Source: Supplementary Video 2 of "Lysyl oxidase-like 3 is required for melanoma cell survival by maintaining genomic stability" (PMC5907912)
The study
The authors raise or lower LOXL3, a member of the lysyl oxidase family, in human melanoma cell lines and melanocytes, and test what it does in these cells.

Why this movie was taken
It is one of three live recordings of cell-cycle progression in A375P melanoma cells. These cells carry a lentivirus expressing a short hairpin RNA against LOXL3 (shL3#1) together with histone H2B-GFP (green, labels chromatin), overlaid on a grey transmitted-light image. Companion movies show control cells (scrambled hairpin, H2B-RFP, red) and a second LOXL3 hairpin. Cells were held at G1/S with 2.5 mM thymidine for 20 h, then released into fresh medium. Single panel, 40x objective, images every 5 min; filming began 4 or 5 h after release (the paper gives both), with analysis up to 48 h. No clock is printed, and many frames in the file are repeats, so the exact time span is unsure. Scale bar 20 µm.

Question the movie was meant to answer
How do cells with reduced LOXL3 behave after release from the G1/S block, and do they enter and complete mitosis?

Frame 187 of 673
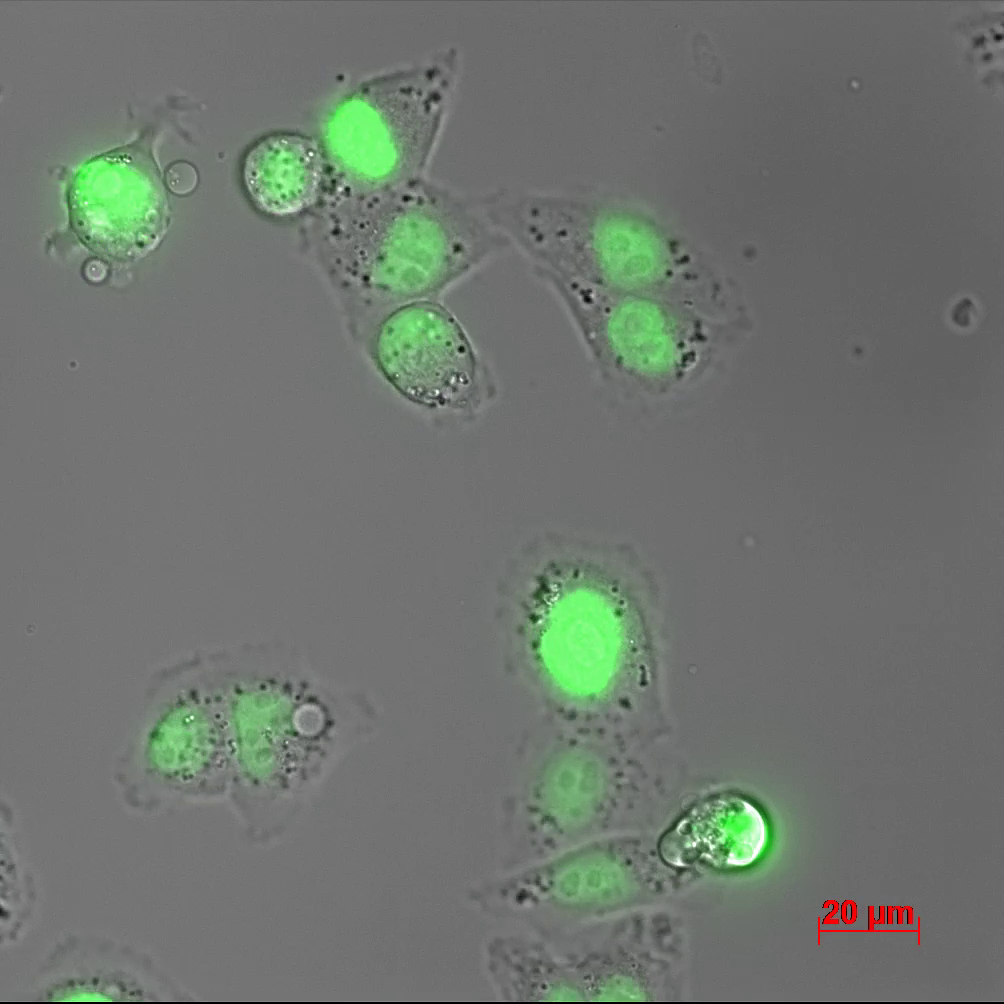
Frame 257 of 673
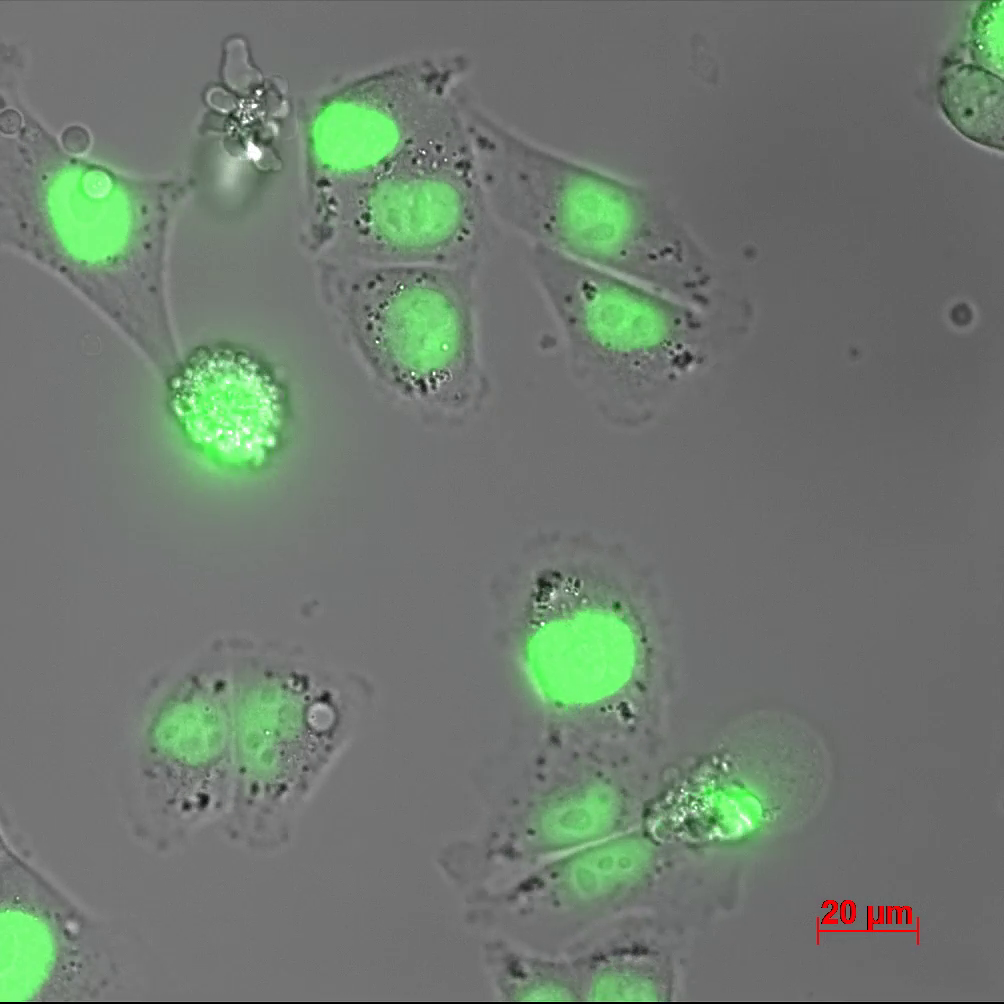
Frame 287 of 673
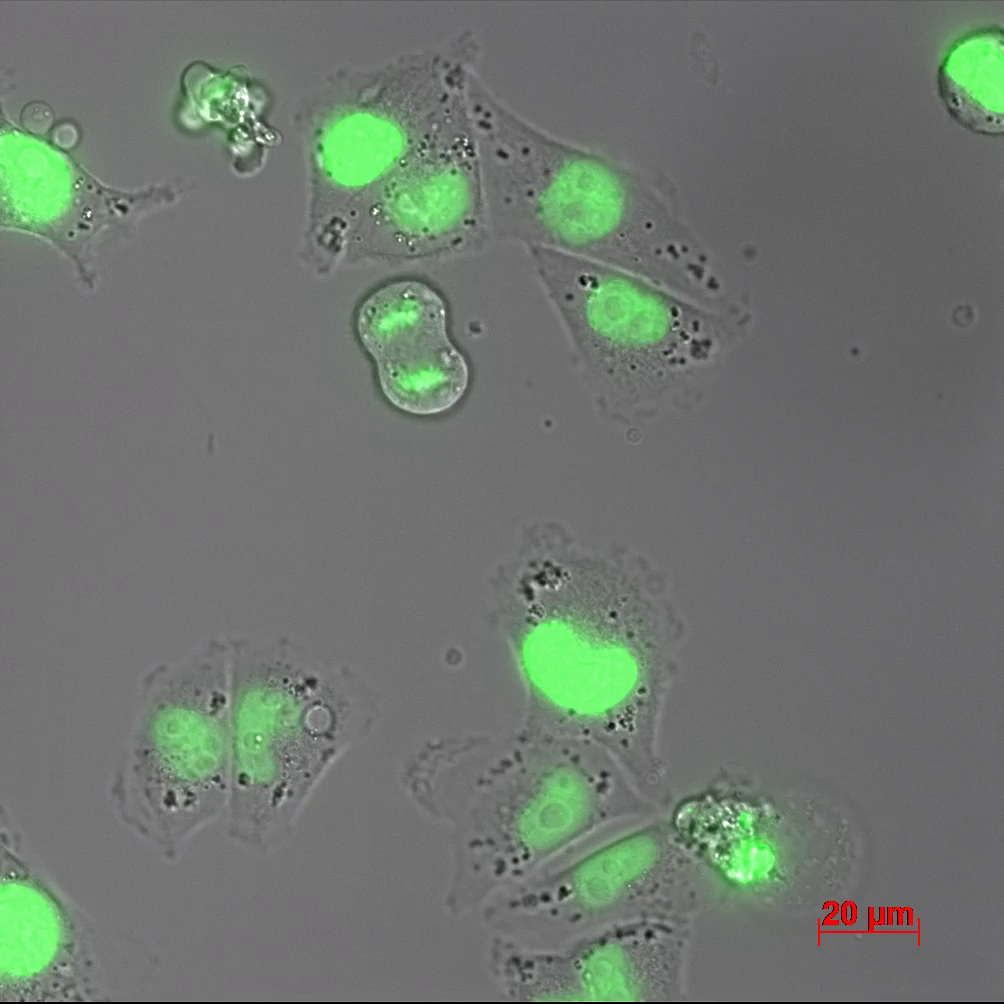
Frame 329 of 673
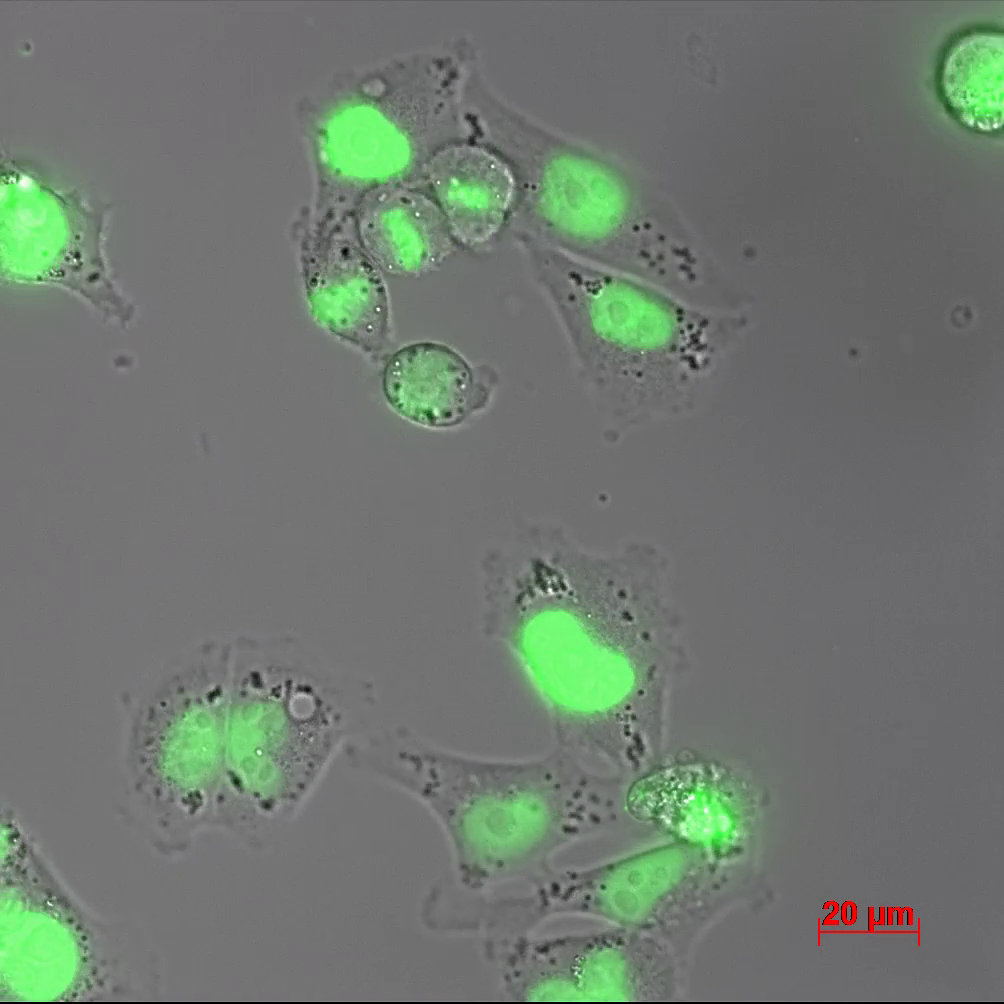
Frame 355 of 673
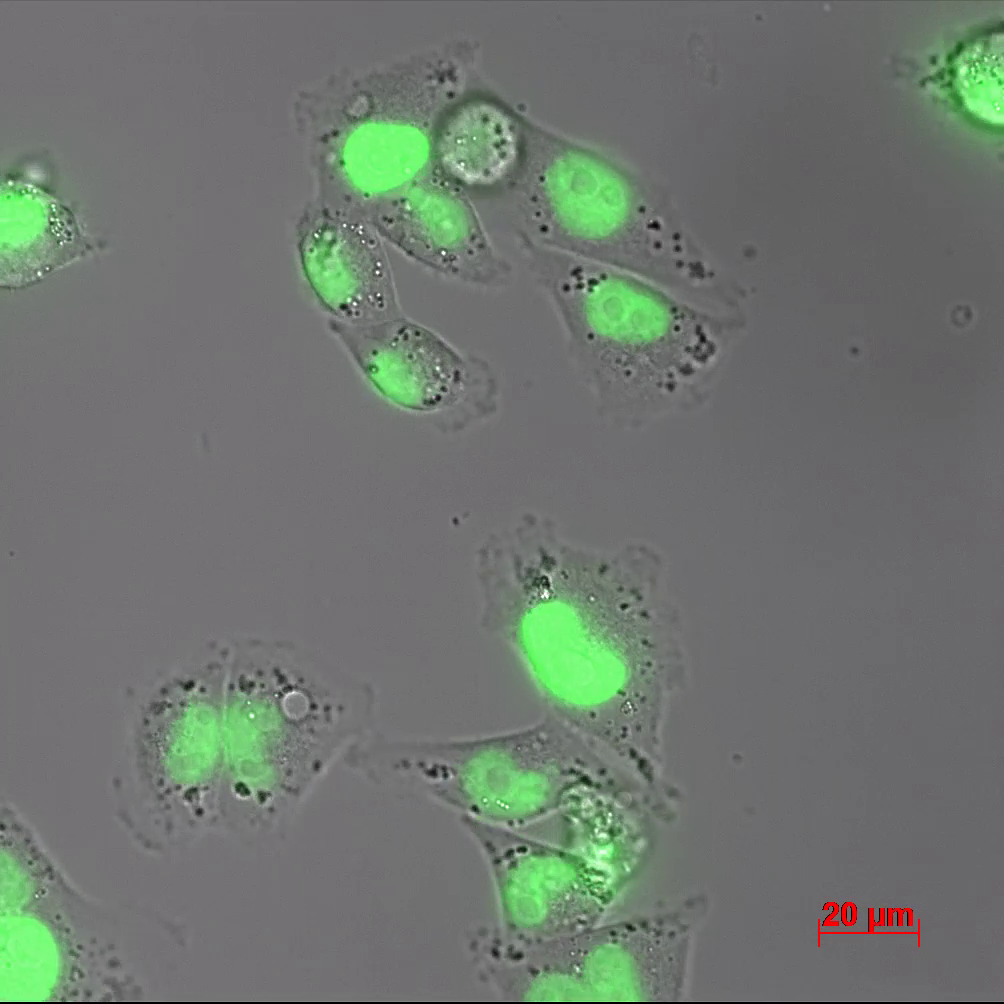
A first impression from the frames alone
Sister border fades long after division, leaving two nuclei in what looks like one cell. Seen: after the long plate hold the sisters flatten side by side, with a straight border between their nuclei (clear about 269-411). From about 441-479 the nuclei press together and overlap. By 513-671 I can follow only one star-shaped outline with shared processes around the nuclear mass, and no second outline. Known: an unresolved intercellular bridge can regress late and make a binucleate cell. Inference: abscission may never have finished, or the sisters fused. This would be a delayed cytokinesis failure that is missed if division is scored when the furrow closes. It would also change the notes' reading: part of the late lobed shape may be two apposed nuclei. Thin overlapping sisters remain a real alternative, and a line still separates the nuclear masses late on.

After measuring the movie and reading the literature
Sister cells stay separate; apparent merger is illusory
Two daughter melanoma cells that seem to merge into one two-nucleus cell late in the film still have a line between them, which becomes fainter for a while and is sharp again by the end, so they most likely remain two closely packed cells.

Not testable here: membrane continuity, cytoplasmic exchange and a midbody bridge. What can be asked of histone and transmitted light is whether the border between these two sisters really goes. This is one pair in one movie.

The division is as described. Two chromatin masses are seen at frame 139, a furrowed pair by 143, and two separately spreading outlines with a gap at 147-173. The sisters flatten together with a straight bright line between the nuclei. From about 485 the nuclei press together and the pair acquires a shared star-like outline, so the reader's impression is understandable.

Removing the green changes the picture. A line is visible in the frames viewed from 355 to 521, is weak and oblique at about 531-609, and is sharp and edge to edge at 629-671. It ends in the concave corner of the outline above the nuclei and continues below them, which a nuclear fold would not readily do.

A ridge measurement agrees. The border averages 8.7 grey levels at 355-410, 5.6 at 575-599 and 11.7 at 650-671, against about 4 in parallel corridors. It beats the null median in 133 of 133 frames and the highest null in 121 of 133. Against my reading, 11 of the 12 failures fall in the fade, and at 591 the middle and lower parts look like background. With equal angle jitter for border and null, 28 of 34 fade frames and 18 of 19 late frames pass. A clear control border scores 12.0; lines through one single nucleus score 1.3-3.6.

Cytoplasmic texture on the two sides, equal at 355-410, diverges: the right is coarser in 33 of 34 fade frames and 19 of 19 late frames. Shared cytoplasm would not predict that, though it is not proof.

In the control movie, one pair of nuclei in one round outline proved to be two cells, because one partner later divided alone. One division followed in Video 3 gave two separate cells. Neither movie was scored systematically.

I conclude that this pair remains two apposed, membrane-divided cells, about 92% likely. The fade and return are seen; tilt or overlap as the cause is inferred.

The paper does not mention cytokinesis or binucleation, and Fig. 6, Supplementary Fig. 6 and the Supplementary Tables do not score them. Mistaking neighbouring adherent cells for one binucleate cell is already described, as is cytokinesis failure after damaged mitosis. That the late lobed shape contains two nuclei is correct but routine; nothing new remains.

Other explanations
1. Late regression of an unabscised bridge, making a binucleate cell. For: long plate hold; known kind of event after damaged mitoses; faint border at 575-600 and shared outline. Against: no furrow retraction seen; full-width border back at 629-671; textures diverge. About 4%.
2. Sister fusion after complete division. For: shared outline. Against: the same evidence. About 1%.
3. The late line is a nuclear edge or fold, not a cell border, which would leave rivals 1 or 2 open. For: in places it follows the edge of the right nucleus. Against: it extends beyond both nuclei to the cell margin at the top and below them, where the earlier border was. About 3%.
Not exclusive of the best explanation: (a) the membrane-divided sisters are still joined by a narrow midbody bridge; not testable here, about 5-10%, no bridge seen. (b) Focus or compression contributes to the fade; contrast varies between neighbouring frames, but nucleoli and granules stay sharp through it, so it is unlikely to be the sole cause.

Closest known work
Nearest: PMC11755469 (opened, passages): two neighbouring adherent mononucleate cells can be mistaken for a binucleate cell when only nuclei are stained. Same: the misreading found here. Differs: fixed cells, micronucleus assay. Nothing is left as new.
PMC12217976 (opened, passages): BLM-deficient cells under replication stress abandon cytokinesis and become binucleate. Same kind of event as the first reader proposed. Differs: here the border persists.
PMC5520019 (opened, passages): PARP inhibition in BRCA2-deficient cells gives chromatin bridges, cytokinesis failure and multinucleation. Relevant because the source paper reports lower BRCA2 after LOXL3 loss. Differs: no chromatin bridge noticed and no binucleation shown here.
PMC8699595 and PMC10185344: abstracts only. PMC6678131 and PMC12619944 (LOXL3 reviews): abstract openings only.

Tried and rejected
Nuclear segmentation merged both sisters from frame 259 on in the sampled rows, so it could not measure the gap. The fraction of path with positive ridge was uninformative, near 0.94-1 for border and null. Hand-placed end points could favour the border, so border and null were repeated with equal angle jitter; the result held, with the stated failures. Equalisation of H2B-GFP as a test of shared cytoplasm was not attempted: the green display is bright and was processed. Membrane, midbody and photobleaching tests cannot be run on this file.

